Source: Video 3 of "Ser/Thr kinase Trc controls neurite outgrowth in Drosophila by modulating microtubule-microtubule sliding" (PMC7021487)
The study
The authors ask how microtubule sliding, the transport of microtubules along each other by motor proteins, is regulated in Drosophila cells that are not dividing, and test the Ser/Thr kinase Tricornered (Trc).

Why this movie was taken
It compares cultured Drosophila S2 cells with and without Trc, and with different forms of Trc put back. Four labelled panels, left to right: control (Ctrl); endogenous Trc depleted with dsRNA against a non-coding region (Trc 3'UTR RNAi); the same depletion plus wild-type Trc (+ WT); the same depletion plus Trc lacking kinase activity (+ kinase dead). Cells express tdEOS-tagged alpha-tubulin 84b. A small circular region of each cell was photoconverted with 405 nm light, and the photoconverted microtubules are shown in white on black. Cells were plated with cytochalasin D and a low dose of taxol. Spinning disk confocal imaging, 1 frame per minute; the printed clock runs from 0 to 16 min. Scale bar 10 µm.

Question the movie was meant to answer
How does the distribution of photoconverted microtubules change over time in each condition, and do the four conditions differ?

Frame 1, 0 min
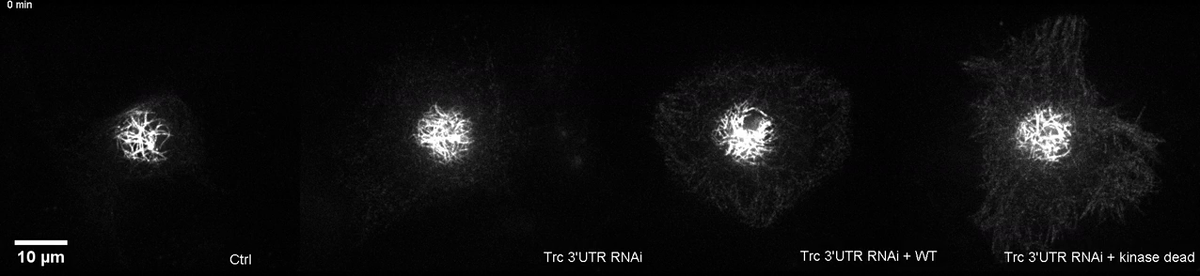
These are interphase Drosophila S2 cells, whose dense microtubule network is both a track for motors and a cargo. In earlier work, kinesin-1 slid one microtubule along another in many cell types, including neurons (PMC4739764), and the kinesin-6 Pavarotti, a strong microtubule bundler, was proposed to act as a brake on it (PMC4838857). Sliding helps push out processes in cells and young neurons, so cells need a way to turn it down. The test here is whether Trc, an NDR-family kinase, does this, and whether it needs its catalytic activity. Cytochalasin D removes most of the actin cortex's resistance, and low taxol damps microtubule growth and shrinkage, so marked polymer that later leaves the patch should mostly have been transported.

At time zero all four cells hold their converted tubulin in a compact central patch, about 7 µm across at half its brightness in the control and 9–10 µm in the other three. In the Trc-depleted cell the patch resolves into short, curved microtubule segments crossing at many angles, with few extending beyond its edge. Microtubules in the patch of the wild-type rescue cell bend around a dark space, perhaps an organelle. Both rescue cells, especially the kinase-dead one, already show a faint peripheral microtubule network. This is probably background signal rather than sliding, so later spread must be judged against each cell's own start.

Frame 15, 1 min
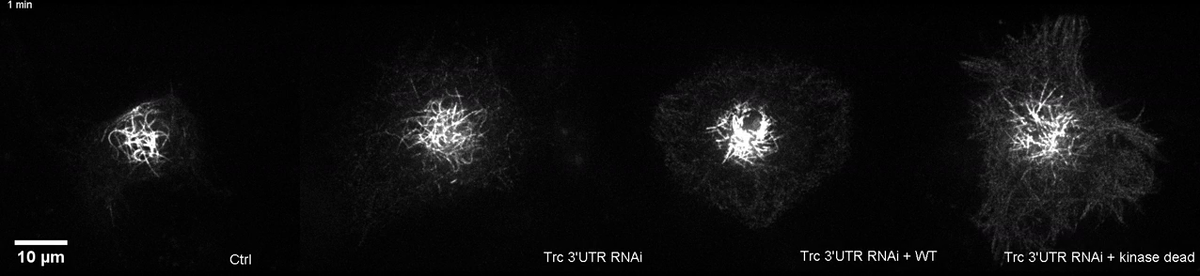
In the two cells without active Trc, microtubules are already being moved out of the marked region. In the kinase-dead cell, bright, fairly straight filaments splay up to about 5 µm beyond the original edge, while gaps open inside the patch. That emptying favours transport over growth at the ends, and several µm in a minute fits motor-driven sliding, probably by kinesin-1. The depleted cell's patch loosens similarly, with separate curved microtubules scattering in many directions.

The control's microtubules also rearrange, bending into loops at the patch edge, but most stay close. The wild-type rescue changes least: its patch remains compact with short projections, although the arc around the dark space has fragmented. This early difference suggests that Trc's kinase activity restrains sliding, but there is only one cell per condition. Fainter filaments appearing farther out in the depleted cell could partly be released marked tubulin re-entering polymer.

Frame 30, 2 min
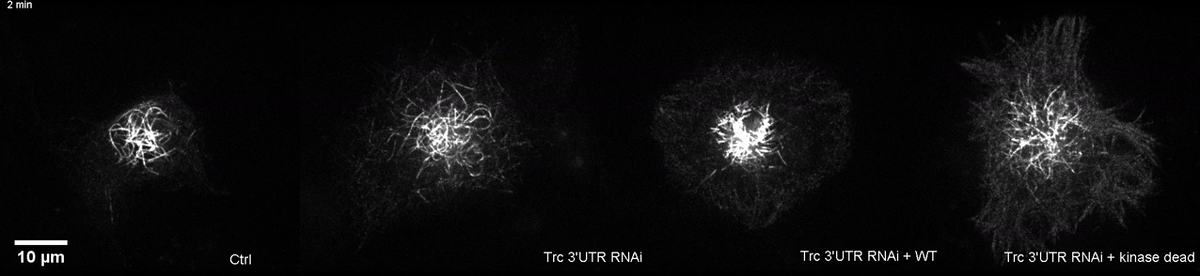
Microtubules in the Trc-depleted cell keep leaving the patch and rearrange more than in any other cell, and long, bright filaments now reach roughly 10 µm or more from the patch centre in nearly all directions. The patch lost more of its signal in the first minute than in this one, so bulk export is not accelerating. Many filaments are swept into arcs, probably because motors push them along a crossed network while crosslinks or obstacles hold other parts back. The spread looks like redistribution of whole filaments, since bright segments lie well outside the patch while its core thins.

In the kinase-dead cell the marked microtubules also disperse further, and the dense core opens into a looser, radiating array. Its filaments rearrange too much in a minute to follow individually.

The control's microtubules keep coiling and shifting near the original edge, so motors are probably still working there, but with little net export. The wild-type rescue keeps a bright, compact core, though a few filaments now project outward, so restored Trc appears to limit movement rather than abolish it. Active Trc thus still goes with retention, in one cell each.

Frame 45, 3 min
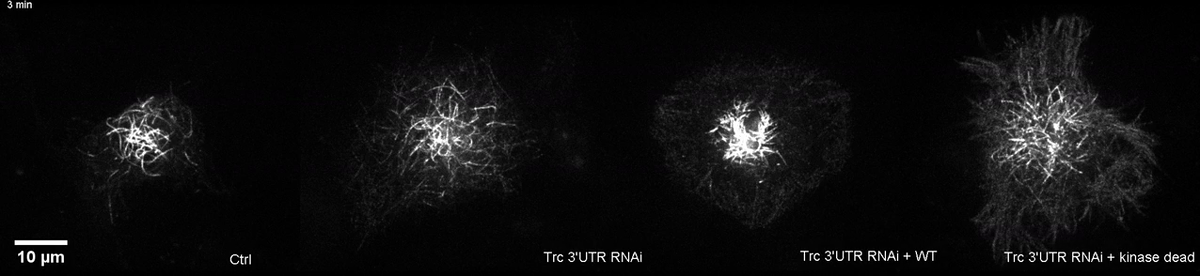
In the kinase-dead cell, motors appear to be pulling apart what was still a shared core. The thick, joined strands that crossed the patch a minute ago have become many separate, shorter-looking microtubules, scattered at mixed angles with dark gaps between them, and some lie farther out. Individual filaments probably slide past one another in bundles that fall apart; some may also break or tilt out of focus, which one optical plane cannot rule out.

The Trc-depleted cell keeps exporting marked filaments and has lost nearly a third of its core signal, yet the centre is still about three times as bright as the surrounding mesh, so export is substantial but incomplete.

The control's microtubules are now leaving too: the loops at the patch edge have opened, and several curved filaments extend a few µm to either side. Endogenous Trc therefore seems to slow sliding without stopping it.

In the wild-type rescue, the core stays dense and opens into a horseshoe around the dark space, with little net spread. Its retention, stronger than the control's, could reflect excess Trc, or simply cell-to-cell variation.

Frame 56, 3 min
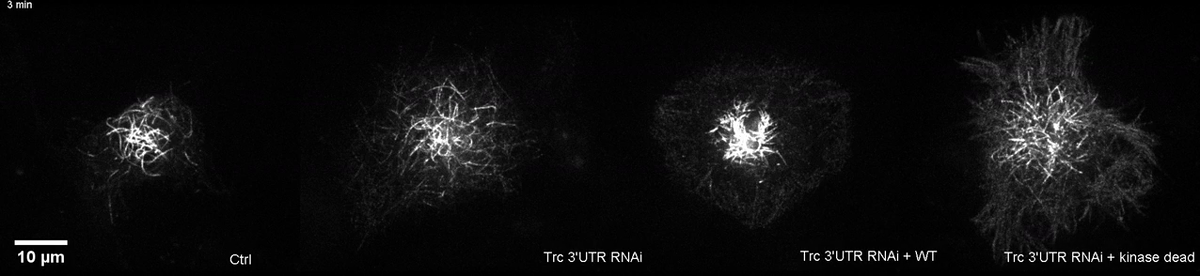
No microtubule in any of the four cells has visibly moved: the clock still reads 3 min and each filament keeps its place and shape. This is the same recorded time point, so the stillness does not mean the motors have stalled.

The held view does show the state of the network. At the edge of the kinase-dead cell's former patch, one marked microtubule is bent into a tight hairpin, while others nearby lie almost straight. Microtubules are stiff, so such a bend probably means that motors are pushing part of the filament against a crosslink or obstacle, although a single time point cannot show the force or its direction.

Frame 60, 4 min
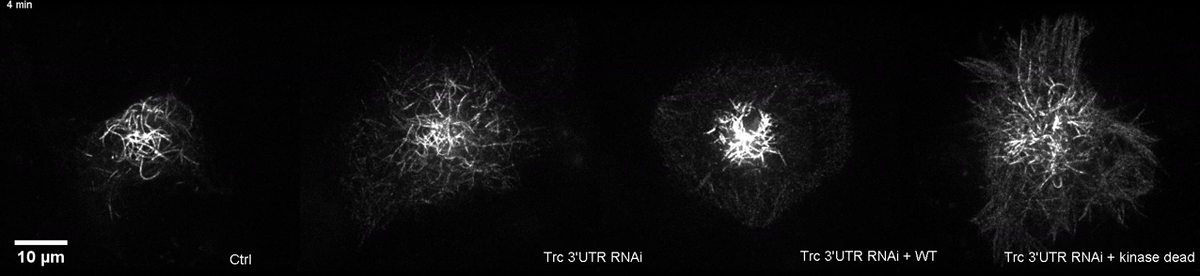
In the kinase-dead cell, motors appear to be carrying microtubules into the existing bundle at the cell's upper edge. A short marked segment there has probably advanced about 2 µm with little change in length, its trailing end moving outward along with its leading end. Growth at one tip would not do that, so sliding fits better, though matching it across a one-minute gap is tentative. A longer filament beside it now runs from near the core well into the same bundle, suggesting that the unmarked microtubules there serve as tracks. The earlier tight hairpin has given way to a broader arch, and another hairpin has appeared on the opposite edge, so such bends change within a minute, as expected if pushed filaments buckle and then relax.

The Trc-depleted cell's marked mesh spreads a little more evenly, with its centre still enriched. The control's microtubules curl into broad loops, and about a fifth of the core's marked signal has now moved out, so export is under way there at a slower pace. The wild-type rescue still holds its dense horseshoe, fringed by short filaments.

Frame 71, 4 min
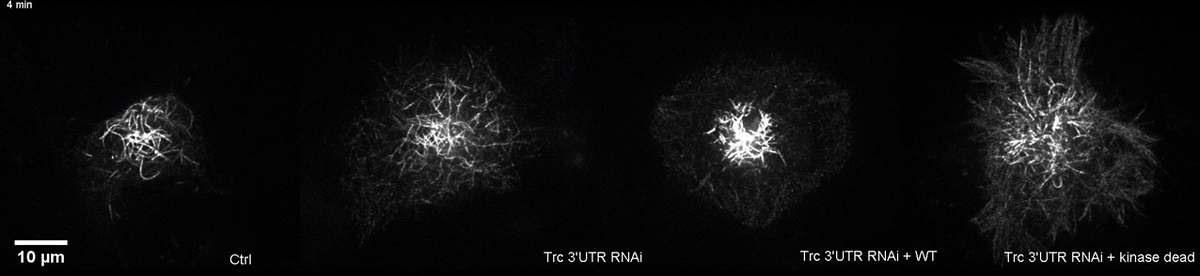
No microtubule in any of the four cells has visibly moved: the clock still reads 4 min and every filament keeps its position and shape, including the hairpin at the kinase-dead cell's patch edge. This is the same recorded time point, so it says nothing about whether motors have paused or how long that hairpin lasts.

The held view does show that retention in the control is not complete. Most of its marked microtubules stay coiled in the central network, but a few faint, separate filaments lie well away from it, one roughly 15 µm from the patch centre. They could be microtubules that motors have carried out, which would fit slow sliding with endogenous Trc present, but background signal or marked tubulin re-entering polymer could also explain them. The wild-type rescue's marked filaments remain concentrated in its core, with only the faint peripheral network beyond.

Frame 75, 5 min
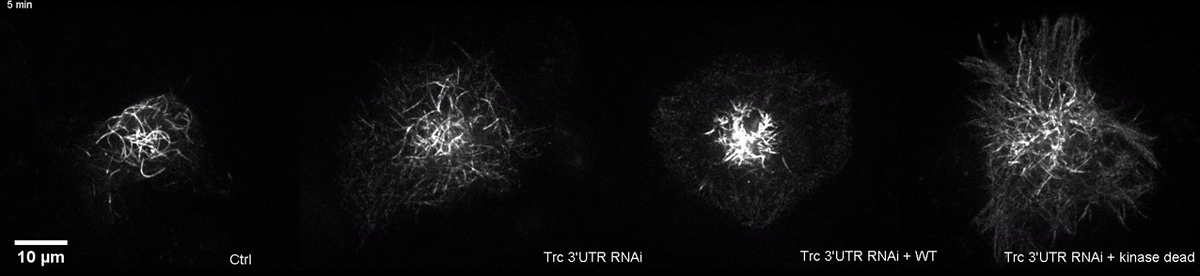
In the Trc-depleted cell, motors keep reworking the core while also carrying microtubules farther out. The tight lattice of crossed microtubules has loosened into a sparser net of curved strands, a gap has opened beside it, and longer arcs now lie around it. Almost no filament there can be matched with confidence a minute later, so movement remains fast, and the bright filaments reach about 1 µm farther from the centre than a minute ago. Transport probably runs in mixed directions along a disordered network, so much of it produces mixing as well as outward travel.

In the kinase-dead cell, the core holds about the same signal while more marked filaments line up with the bundles at the upper edge. The hairpin is gone within one minute, supporting brief buckling and release.

The control's microtubules swing into wider loops, yet a hooked filament at the lower edge largely keeps its place, perhaps because it is anchored. In the wild-type rescue, short filaments at the rim shift, but the bright core is retained. Activity of Trc still goes with less dispersal.

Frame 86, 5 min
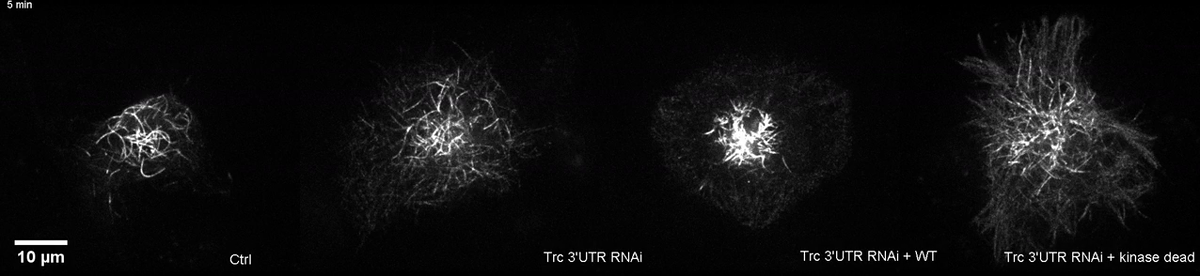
No microtubule in any of the four cells has visibly moved: the clock still reads 5 min and every filament keeps its position and shape. This is the same recorded time point, so it says nothing about whether motors have slowed.

The held view does show that export in the kinase-dead cell is uneven. Bright marked microtubules radiate from the core toward the upper bundles and the left side, while the lower part of the cell holds mostly the fine, faint network that was partly visible at the start. One straight marked filament, about 4 µm long, lies at the border between the two. Motors probably deliver microtubules best where aligned bundles offer tracks, though the core's position could also explain the bias. The faint lower network should therefore not be counted as sliding without comparing it with time zero.

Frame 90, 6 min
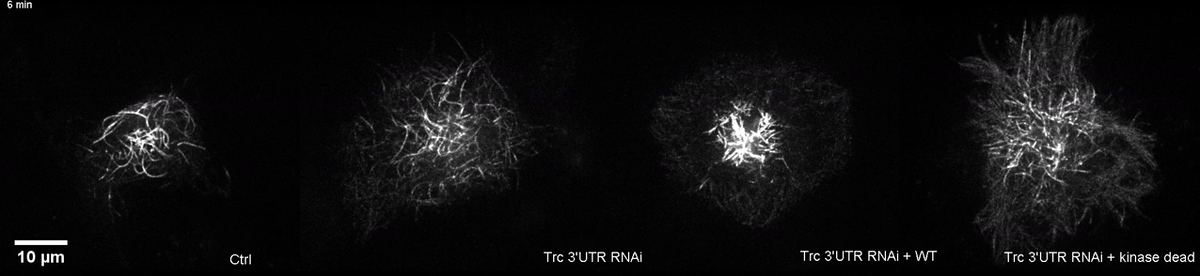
In the Trc-depleted cell, motors keep carrying long marked microtubules out of the centre. A curved filament, or two aligned end to end, about 9 µm long now arcs away from the core where only a short segment lay a minute ago. Polymer growth alone is unlikely to explain this under taxol, though a filament could also have tilted into focus. The core loosens again, and several strands at its lower edge now bend into U-shaped loops, with small curls in the mesh beyond, probably because motors push filaments whose ends are held. Movement is not uniform: one curved filament to the left of the core stays within about 1–2 µm of its earlier position, perhaps because it is crosslinked or pushed from both directions.

The kinase-dead cell's scattered core is also reshuffled, with little further spread. The control's microtubules gather into a broad arc, and its core has now lost nearly a third of its marked signal. A short marked segment has become clear about 18 µm away in the tip of a process, perhaps a filament delivered there. The wild-type rescue opens slightly around its dark space but keeps about nine-tenths of its core signal, so retention is strongest where Trc was put back.

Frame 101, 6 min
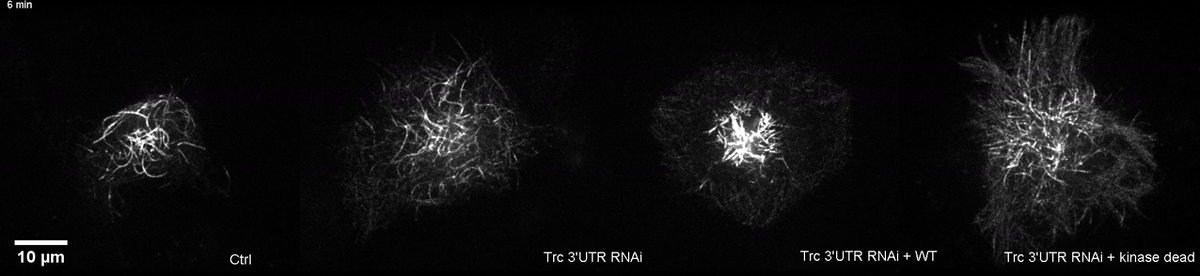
No microtubule in any of the four cells has visibly moved: the clock still reads 6 min and every filament keeps its position and shape. This is the same recorded time point, so it says nothing about whether motors have slowed.

The held view does show how marked microtubules are arranged in the kinase-dead cell. On its left side, several short, separate filaments, about 3–4 µm long, lie roughly parallel and point toward the cell edge, whereas those nearer the core cross at many angles. Motors probably push filaments outward most effectively where neighbouring microtubules are aligned, and the edge may then help to align them. Just below the core, other filaments arch around a rounded dark space about 4 µm wide, perhaps an organelle that deflects them. A single time point shows only the arrangement, so growth in place or alignment that existed before conversion could also contribute.

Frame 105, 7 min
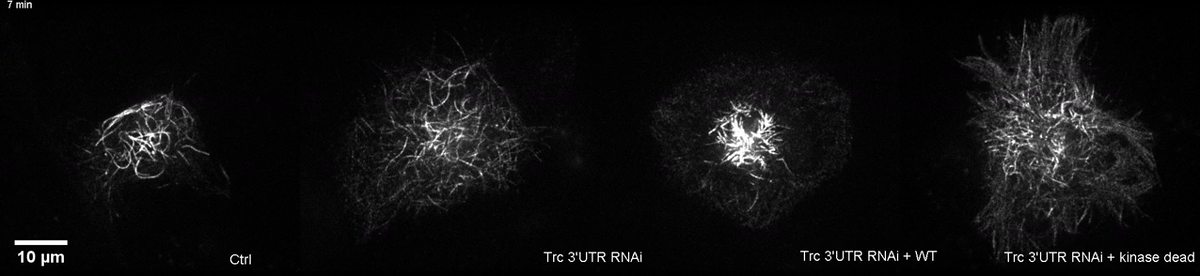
Motors in the Trc-depleted cell keep reshaping the network, and many of the bends they make last less than a minute. The curls in its lower mesh have disappeared and straighter filaments lie there instead, while a broad U and a tight hook have formed above the core. Pushed microtubules probably buckle, then release or slide away, although tilting out of focus could hide some. The curved filament to the left of the core, which had stayed nearly still, has now probably shifted about 2 µm outward and come free of the strands it met at its inner end. Its earlier stillness was therefore temporary. One bright strand in the core moves only about 1 µm, so mobility remains uneven.

The kinase-dead cell's core breaks up a little more. The control's microtubules align along the upper border of their cluster and loop below it, and its core is down to about three-fifths of its starting signal, so slow export goes on with endogenous Trc present. The wild-type rescue's dense core barely changes, but a curved marked filament has appeared in its lower cytoplasm, either exported there or tilted into focus.

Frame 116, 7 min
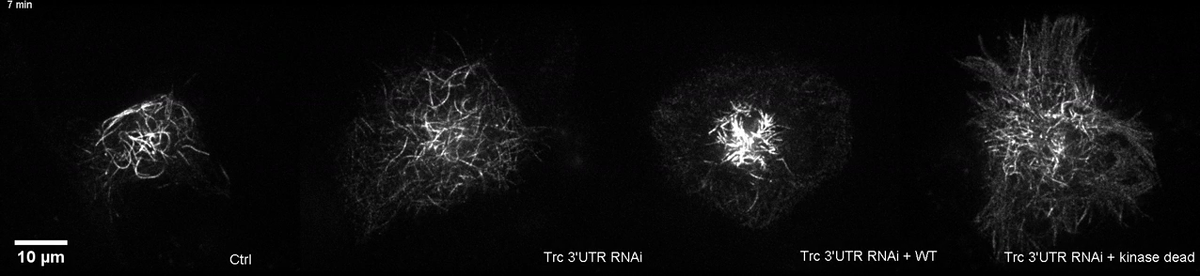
No microtubule in any of the four cells has visibly moved: the clock still reads 7 min and each filament keeps its position and shape. This is the same recorded time point, so it says nothing about whether motors have paused.

The held view does qualify my earlier idea that aligned bundles direct export in the kinase-dead cell. In its right lobe, faint bundles sweep along the cell margin and around dark spaces that are probably organelles, yet few bright marked microtubules lie among them. Aligned tracks alone therefore do not ensure delivery. These bundles run along the edge rather than straight out from the core, so filaments may seldom enter them, or the organelles may block the way. Along the lower margin, a few brighter filaments about 3–4 µm long point outward. Motors may have carried them there, but labelled background or tubulin re-entering polymer could also contribute.

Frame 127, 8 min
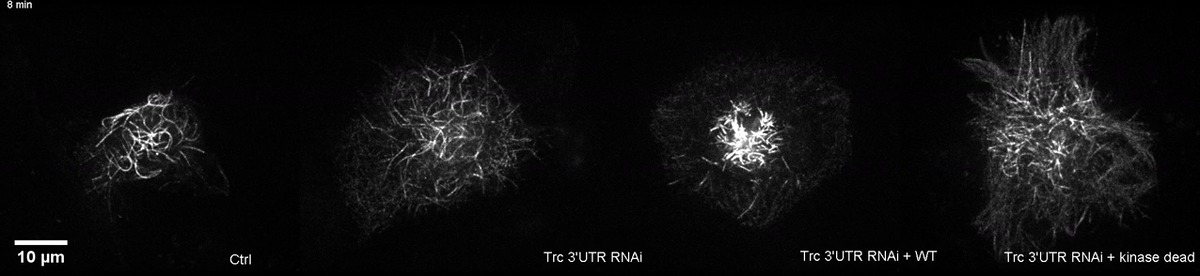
In the Trc-depleted cell, motors keep moving microtubules in and around a core that is still enriched. The broad U above it has opened into separate strands and the tight hook is gone, while a new C-shaped loop has formed nearby, again suggesting buckling and release. The curved filament left of the core has probably slid another 1–2 µm outward, largely keeping its shape. Joined strands now reach toward it from the core, perhaps filaments being pulled out along one another.

Wild-type Trc's retention is leaky. Its horseshoe frays into distinguishable filaments, and one strand now runs a few µm out from the core's lower left rim. The curved filament in the lower cytoplasm, first visible a minute ago, has its outer tip about 2 µm nearer the cell edge, some 15 µm from the core, and further short segments have appeared beside it. Outward sliding fits, but growth or a small focus shift could also lengthen a filament in one plane.

The control's upper strands curl into a small loop, with little net spread. The kinase-dead cell's scattered filaments reshuffle without obvious further expansion.

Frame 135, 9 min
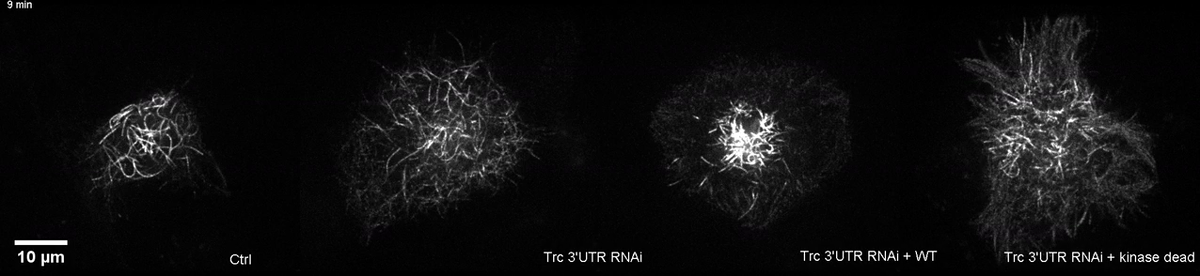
In the wild-type rescue cell, the longer microtubules outside the core are nearly stationary while those in its rim keep moving. In the lower cytoplasm a curved marked filament, about 6 µm long, and a straighter one to the right of it stay within about 0.5 µm of where they were, with similar shapes. Two short filaments at the core's lower left also largely keep their places. The curved filament's outward shift has therefore paused, so transport there is intermittent. In the lower rim, curled filaments have rearranged into a small ring and a hook, so motors probably still push locally, held back by crosslinks or crowding. One short bright segment now lies outside the upper left rim, either newly exported or tilted into focus.

In the Trc-depleted cell, by contrast, central strands reshuffle widely, and a long arc extends left from the core. The kinase-dead cell's filaments also change arrangement throughout its core. The control's small upper loop persists, a longer-lived bend than those in the depleted cell.

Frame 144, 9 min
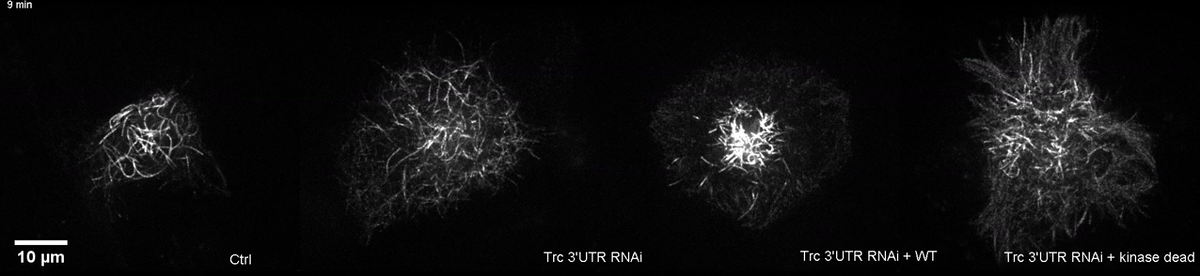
No microtubule in any of the four cells has visibly moved: the clock still reads 9 min and every filament keeps its position and shape. This is the same recorded time point, so it says nothing about whether motors have slowed.

The held view does show how the control slows the loss of its marked microtubules, although its core has by now lost about two-fifths of its signal. At the lower edge of the cluster, bright filaments turn back in U-shaped loops about 3 µm across or wider, whereas a straighter strand about 6 µm long runs along the upper left border. Such tight bends suggest that motors still load these microtubules and that crosslinks or obstacles hold them back, so endogenous Trc probably limits productive sliding rather than removing all force. A single time point cannot tell a loop under load from one held bent by crosslinks. Beyond the loops at lower left lie only a few dim, thin filaments, perhaps single exported microtubules, though background signal or marked tubulin re-entering polymer could also explain them.

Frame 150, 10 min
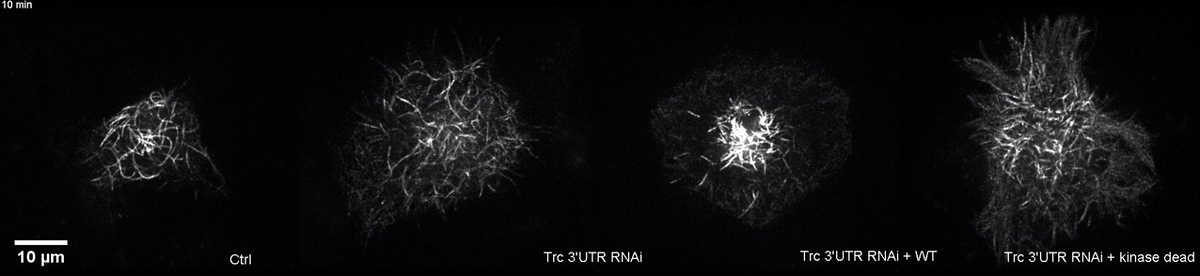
In the Trc-depleted cell, motors keep turning over the core while some microtubules beyond it stay put. The curled strands beneath the core have given way to straighter, shorter segments, and the joined strands above it have rearranged into an S-shaped path, probably as pushed filaments buckle and release. The long arc leading left from the core keeps nearly the same course, as does a filament below it. Beside them, the curved filament followed earlier swings its core-facing end about 2 µm outward and straightens, while its far end shifts only about 1 µm. Its far end is probably held by a crosslink, so this step is more pivot than slide.

The control's bends last longer: its small upper ring has now persisted for three time points, and the U-loops along its lower edge are still there, as if crosslinks hold them. Meanwhile a marked strand is becoming visible along the process on its right side, so some microtubules may be entering that process. The wild-type rescue keeps its dense core, and its peripheral filaments remain nearly stationary. The kinase-dead cell's core reshuffles with little further spread.

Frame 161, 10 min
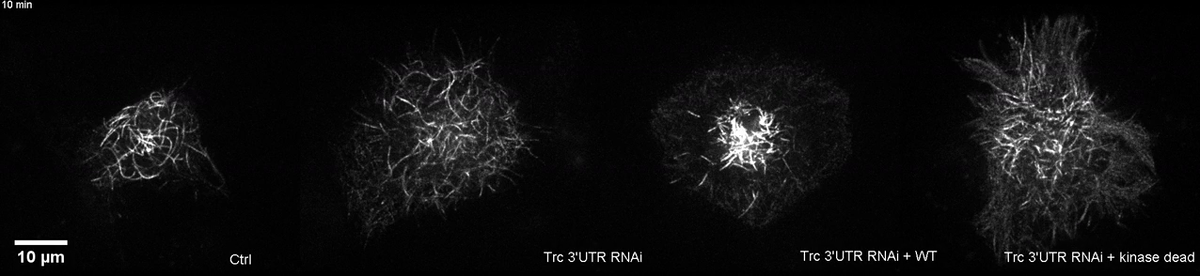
No microtubule in any of the four cells has visibly moved: the clock still reads 10 min and every filament keeps its position and shape. This is the same recorded time point, so it says nothing about whether motors have slowed.

The held view does show how far marked microtubules reach in the Trc-depleted cell. Several separate filaments, a few µm long, point outward at its right and upper edges, the right-hand ones roughly 15 µm from the core. The lower left lobe, by contrast, holds mostly a fine, dim mesh, so the spread is uneven here too, as in the kinase-dead cell. In earlier work on S2 cells, sliding microtubules pushed the membrane out into processes when actin was disrupted. These edge filaments could be doing that, but the membrane is unlabelled, and a single time point shows neither pushing nor how they arrived.

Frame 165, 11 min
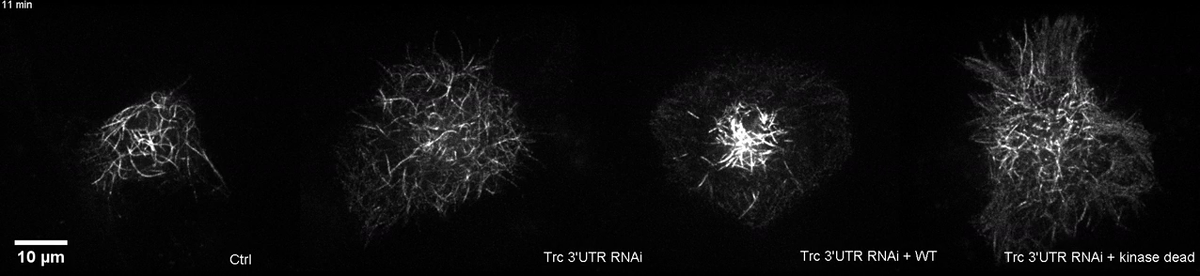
Motors in the Trc-depleted cell have probably drawn several marked microtubules into line. Strands that met at an angle at a bright junction a minute ago now form one smoother path, about 14–15 µm long, from the left arc through the core. It is probably several filaments overlapping or abutting rather than a single one, with slack pulled out as they slide along one another. The S-shaped path above the core has meanwhile come apart, and a long strand now reaches farther left there. Nearby filaments differ sharply: one below the left arc and a small hook near the lower edge stay within about 0.5 µm, so force or crosslinking must vary locally.

The control also has a clearer strand running along the process on its right side, about 12 µm long and half as bright again as a minute ago, so marked microtubules are probably entering that process with endogenous Trc present, though a focus change could contribute. The wild-type rescue keeps its dense core and near-stationary peripheral filaments. In the kinase-dead cell, brighter filaments stand out in the upper bundles, perhaps newly delivered.

